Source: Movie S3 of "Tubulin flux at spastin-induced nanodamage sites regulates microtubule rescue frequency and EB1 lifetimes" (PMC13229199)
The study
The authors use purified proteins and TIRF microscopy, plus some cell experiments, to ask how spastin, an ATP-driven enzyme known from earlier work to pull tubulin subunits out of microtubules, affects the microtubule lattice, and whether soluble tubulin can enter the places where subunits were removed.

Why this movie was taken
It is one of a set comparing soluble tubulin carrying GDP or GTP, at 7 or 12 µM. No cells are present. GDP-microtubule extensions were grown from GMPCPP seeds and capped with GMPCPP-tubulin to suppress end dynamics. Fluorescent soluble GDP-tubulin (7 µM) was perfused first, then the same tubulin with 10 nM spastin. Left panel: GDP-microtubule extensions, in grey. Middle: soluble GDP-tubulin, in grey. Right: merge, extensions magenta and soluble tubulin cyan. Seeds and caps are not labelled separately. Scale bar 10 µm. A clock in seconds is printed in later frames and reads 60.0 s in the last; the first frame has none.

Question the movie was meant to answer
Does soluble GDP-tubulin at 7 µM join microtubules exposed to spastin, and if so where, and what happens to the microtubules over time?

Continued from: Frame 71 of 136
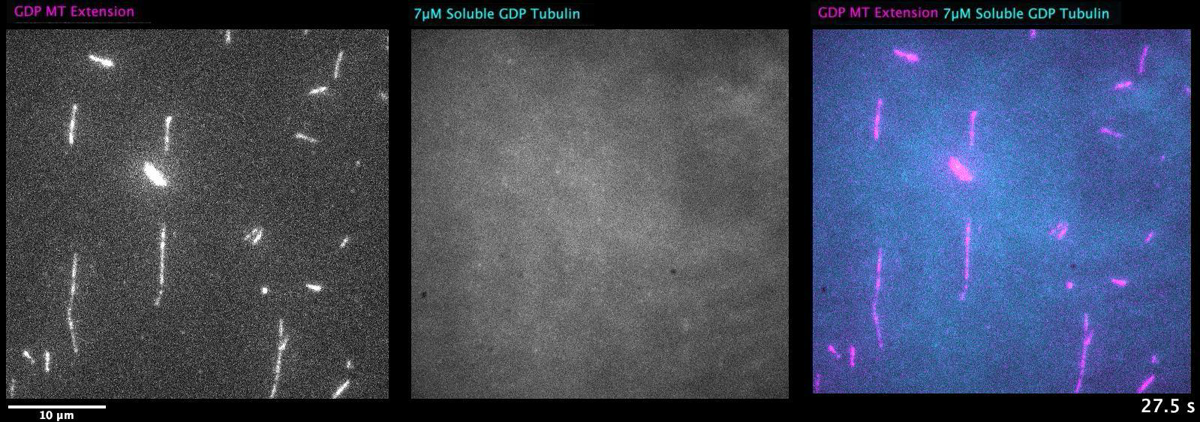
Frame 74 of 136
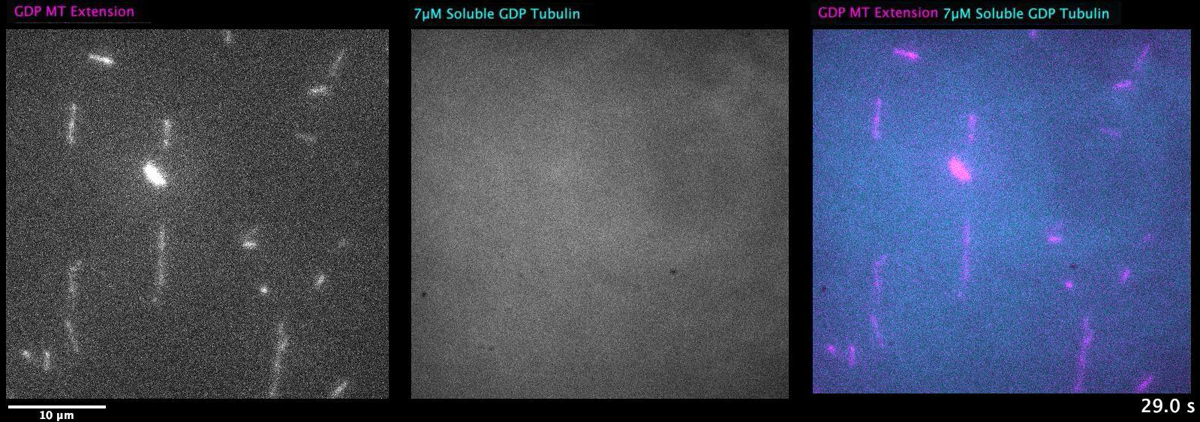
Spastin has probably cut the lower left piece at the sharp bend flagged in the last note, which strengthens the case that the bend was a weakened site rather than uneven labelling. The shaft still bridges the bend at 27.5 s, but by 28.0 s a dim break of about 1 to 2 µm separates two segments, and it persists in sharp focus at 28.5 s. A gap that wide within half a second suggests that a stretch of already thinned lattice gave way. The upper segment then tilts and its free end curls, as expected once a tethered shaft loses its continuation.

The central and right remnants show little measurable loss, and the spur on the right extension persists. The nearby short rods that change angle between moments are probably pivoting on single attachments. General dimming at 29.0 s is focus loss, so it adds no evidence of disassembly.

Soluble GDP-tubulin marks neither side of the new break while in focus, so repair remains undetectable.

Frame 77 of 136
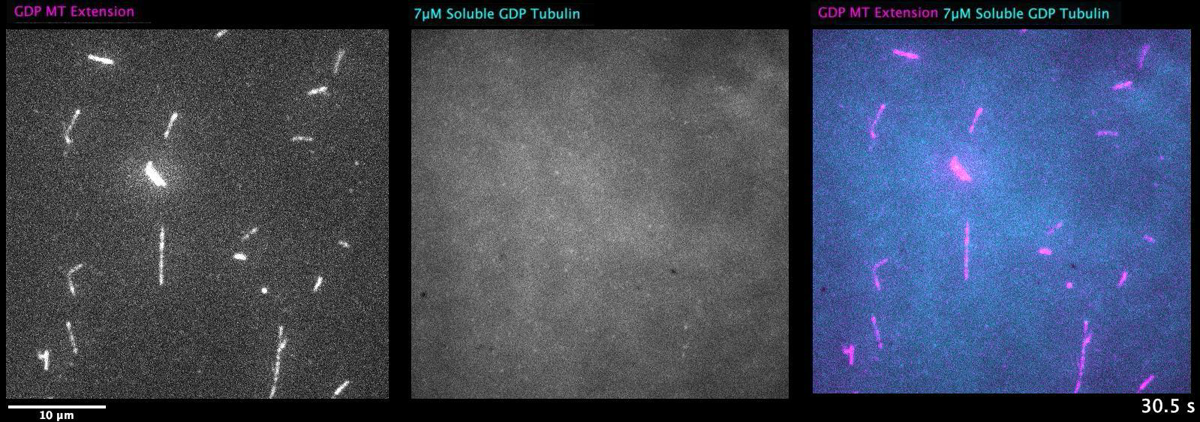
Spastin has probably cut the lower central piece near its far end, at the dim hook flagged earlier as possible damage. The hook is still attached at 30.0 s, then about 1.5 µm is missing at 30.5 s, leaving a straight, blunter end. Losing that much in half a second is too fast for ordinary shrinkage, although an untethered tail swinging out of the TIRF field could look the same.

The upper lower-left segment now folds sharply about 1 to 2 µm from its free end. An intact tube would resist so tight a bend, so the remaining protofilaments there are probably few. The shorter remnant above also has a hooked lower end, while two short rods nearby come into contact, probably by pivoting.

Soluble GDP-tubulin specks now line up along the right extension at 30.0 and 30.5 s, following its shaft near the spur, nearly a tenth above the haze. The extension's own label has been fading meanwhile, and equally bright short rods carry no such row, so bleed-through or chance is unlikely. This is the best sign so far that some GDP-tubulin enters, or at least sticks to, spastin-damaged lattice. The cut ends carry no clear signal.

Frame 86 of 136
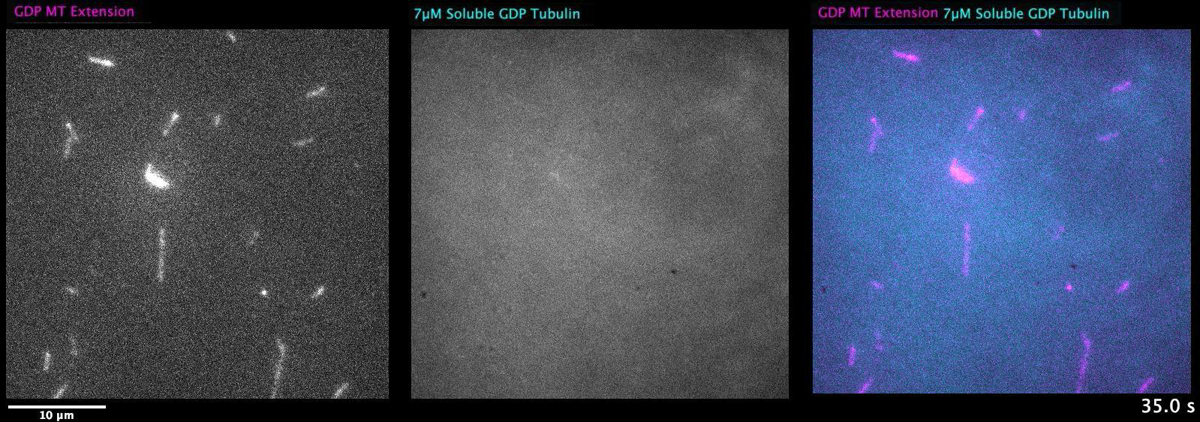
Spastin has probably finished its cut at the sharp fold flagged in the last note. The arm beyond that bend is missing by 31.5 s, and the remaining 2 µm shrinks to little more than 1 µm by 33.5 s, then changes little. The stub may be stable seed or cap lattice, but tilting could also shorten it.

The right extension loses roughly 1 to 1.5 µm from its upper end and has a kinked tip at 34.5 s. The lower central piece loses only about 0.5 µm, so exposed ends still differ widely in stability. The hooked remnant at upper left opens into a Y, then a chevron, suggesting either a weak hinge or two pieces pivoting in contact. A bright short rod near the centre right pivots, then vanishes whole by 32.0 s, more like detachment than disassembly.

The row of GDP-tubulin along the right extension strengthens to about a tenth above the haze at 31.0 s and is still present at 34.5 s whenever focus is good. Lasting for seconds on one shaft, it looks like bound tubulin rather than passing specks. It does not stop that shaft from losing its upper end, so any repair is partial. Softer focus at 35.0 s hides it.

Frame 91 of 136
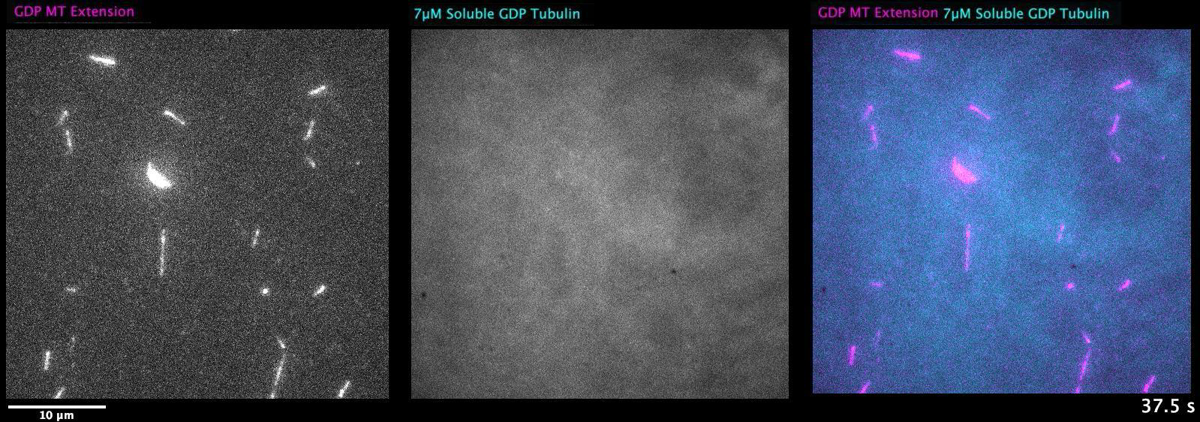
The microtubules have entered a slower phase: most long GDP lattice is already gone, so what remains mainly pivots. The lower central piece loses at most about 0.5 µm, and the short rods that are probably seed or cap lattice keep their length. The exception is the last segment of the lower left extension, which fades and shrinks from about 2.5 µm at 34.5 s to a dim spot by 37.5 s, so unprotected lattice is still being lost. The rod above the clump swings through a wide angle by 37.5 s, as expected if it is held at one point.

The chevron at upper left separates into two segments by 37.5 s, with a small dark gap at the former vertex. Spastin may have cut a last weak hinge, but two pieces losing contact would look the same. The right extension's tip stays kinked, with a dimmer junction beneath it, so damage there remains likely but unproven. The small rod appearing at upper right by 36.5 s probably landed from solution, since its neighbour turns without shortening.

Soluble GDP-tubulin still faintly follows the right extension, and a weaker trace may be starting on the lower central piece. No kink or cut end stands out, and no gap closes.

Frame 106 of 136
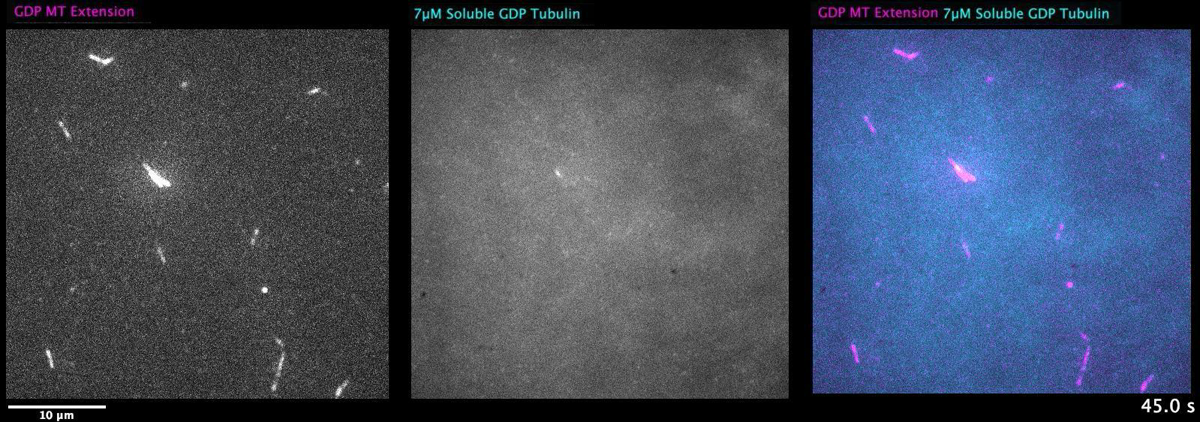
The microtubules have resumed losing lattice, so the slow phase in the last note was only a lull. The lower central piece drops from about 5 to 2 µm, fastest after 42.5 s, and by 45.0 s is dim and tilted, consistent with continued loss from exposed GDP ends, perhaps helped by spastin. The right extension grows more beaded and bends, probably from further lattice thinning.

Several short rods also vanish: the smaller upper-left piece by 42.0 s, the rod above the clump between 42.5 and 43.5 s, and another at upper right by 44.5 s. The rod above the clump first shortens from about 2 to 1 µm, so disassembly contributes there; pivoting before loss would also allow detachment. The long-stable rod at upper left is now kinked, through a weakened hinge or a second piece landing on it.

Soluble GDP-tubulin now draws a faint line on an isolated shaft: from 38.5 to about 44 s it follows the lower central piece, roughly a tenth above the haze, while that piece's own label fades, so bleed-through is unlikely. Tubulin has probably entered, or at least stuck to, this damaged lattice, yet the shaft keeps shrinking. A brighter spot sits on the clump from 40.0 s, where incorporation and a trapped aggregate look alike.

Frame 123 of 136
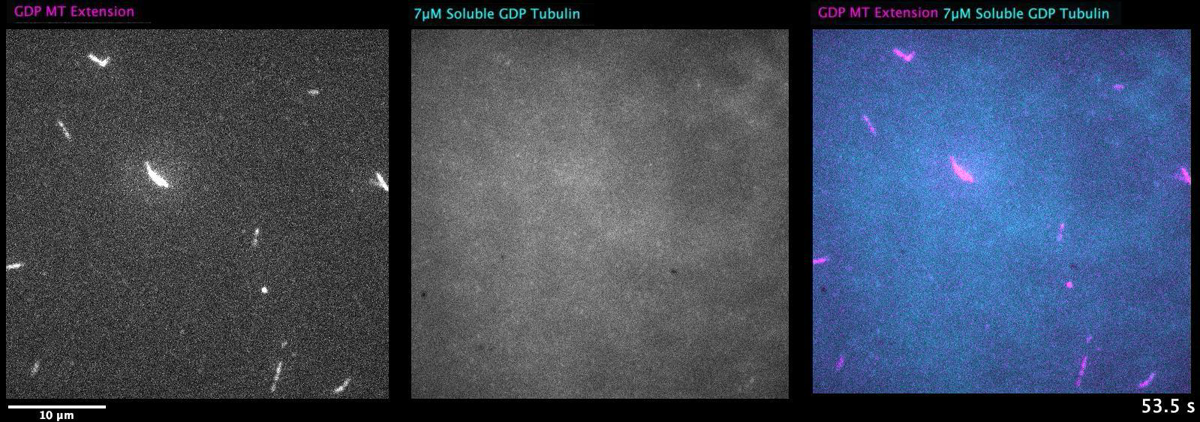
Spastin is now dismantling the last remnants, apparently including short rods that had seemed stable. The lower central piece, already dim, is reduced to a faint smear by 46.5 s and then gone, so its loss ran to completion, and the soluble tubulin on it disappears with it. The rod at lower left, about 2 µm long, pivots intact until 48.0 s. From 49.5 s a small piece lies beside a shorter rod, and by 52.0 s two fragments of about 1 µm have moved apart. One dims and brightens again before dropping from view at 53.5 s, so it may only have lifted off. A cut by spastin fits the splitting best, though a second rod landing cannot be excluded. The right extension loses most of its upper part, leaving a spot separated from a shaft of 2 to 3 µm. The rod at the left edge by 46.5 s probably arrived from solution.

The GDP-tubulin spot on the clump fades and is gone by 53.5 s while the clump stays bright, leaving a weak, broad signal like the one before the spot formed. Spastin removing that tubulin again, release of a trapped aggregate and bleaching would all fit. No cut end gains signal.

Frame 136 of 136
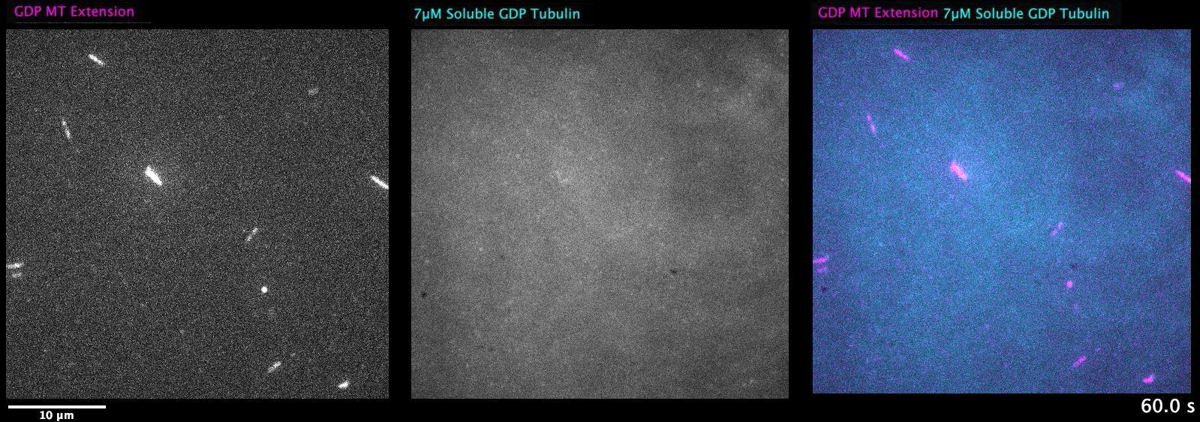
Spastin's long targets are gone, and even the most durable lattice is now losing material. The clump, bright throughout, narrows between 56.5 and 58.0 s, then loses its thin upper tip, shrinking from about 3.5 to 2.5 µm; filaments bundled there are probably being cut or depolymerising, although detachment is possible. The chevron's short arm swings, dims at 56.5 s and is gone by 58.0 s, leaving an unchanged straight rod. That suits release of a weakly joined piece better than steady end shrinkage. The right extension is reduced to a tilted stub of about 1.5 µm. Both lower-left fragments are in view again at times up to 56.5 s, so the earlier absence of one was brief lift-off, and both are missing by 57.5 s.

Soluble GDP-tubulin marks the clump again from about 55.5 s, so tubulin comes and goes there, through incorporation or sticking. Across the minute it also lay faintly on the right extension and on the lower central piece for several seconds each, at most about a tenth above the haze, but it never built up at a cut end or closed a gap. At 7 µM, GDP-tubulin therefore joined at most sparsely and did not prevent the extensions' near-complete loss within 60 s.

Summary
Microtubules are tubes of tubulin whose GDP lattice holds together only while its ends are protected and its wall is intact. Spastin appears to attack the wall. At 0.0 s on the clock the long extensions were largely continuous; the opening picture is the same image, so the film has no separate record of these microtubules without spastin. The right extension abruptly lost about 5 µm between 1.5 and 2.0 s, by cutting or detachment, and its bent tip soon after. The left bowed at 11.0–11.5 s and opened by 12.0 s, and the central one broke by 15.0 s. The left gap then widened to about 9 µm by 20.5 s, so uncapped GDP lattice probably depolymerised after each cut, perhaps helped by further extraction. Several remnants bent sharply and then broke between about 22 and 32 s. After slower loss near 35–38 s, the lower central piece shrank away soon after 46.5 s. By 60.0 s only short pieces and a smaller clump remained. Free GDP-tubulin did not visibly rebuild any gap.

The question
At 7 µM, GDP-tubulin joined microtubules weakly at most. Faint signal followed the right extension from about 16 s, strongest near 31 s (frames 76–78), and the lower central piece from 38.5 to 44 s (frames 93–100), roughly a tenth above the haze at best. It rose while the extension label faded, and equally bright rods lacked it, so bleed-through is unlikely; lattice entry and sticking to damaged lattice are not separated. The clump carried a brighter spot from 40.0 s and again from about 55.5 s. Cut ends stayed unmarked and the extensions were almost completely lost within 60 s. In companion movies, 12 µM GDP-tubulin reaches about 13% of the haze over all lattice by 40 s, against about 4% here outside the clump, and 7 µM GTP-tubulin is clearly stronger still, though display scales differ. The authors describe incorporation arrows for those movies and none for this one. A long spastin-free period is not shown here.

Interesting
1. Soluble tubulin lay along the lower central piece just before that piece disappeared. Damaged wall may take up GDP-tubulin that cannot hold the tube together, or may simply expose sticky surfaces. I am fairly sure of the signal, but not of its cause. Washing out free tubulin, with a spastin mutant that binds but cannot extract, would test it.

2. Sharp bends or bows preceded losses in the left extension (11.0–12.0 s), the right one (22.0–23.5 s) and the lower left pieces (27.5–28.0 s and 30.5–31.5 s). Such bends may mark partly dismantled walls; laser-damaged microtubules that bend also usually break (PMC7280784). I am moderately sure, since overlapping or loosely held pieces can look bent. Electron microscopy of samples stopped early, or measuring stiffness while tracking lattice intensity, would test it.

3. The clump and some short rods outlasted the long extensions. GMPCPP lattice may resist spastin or simply not depolymerise after a cut; bundling may also shield filaments. Confidence in the survival is high, in the cause low. Separately labelled seeds and caps, and single versus bundled filaments at equal spastin, would separate these.

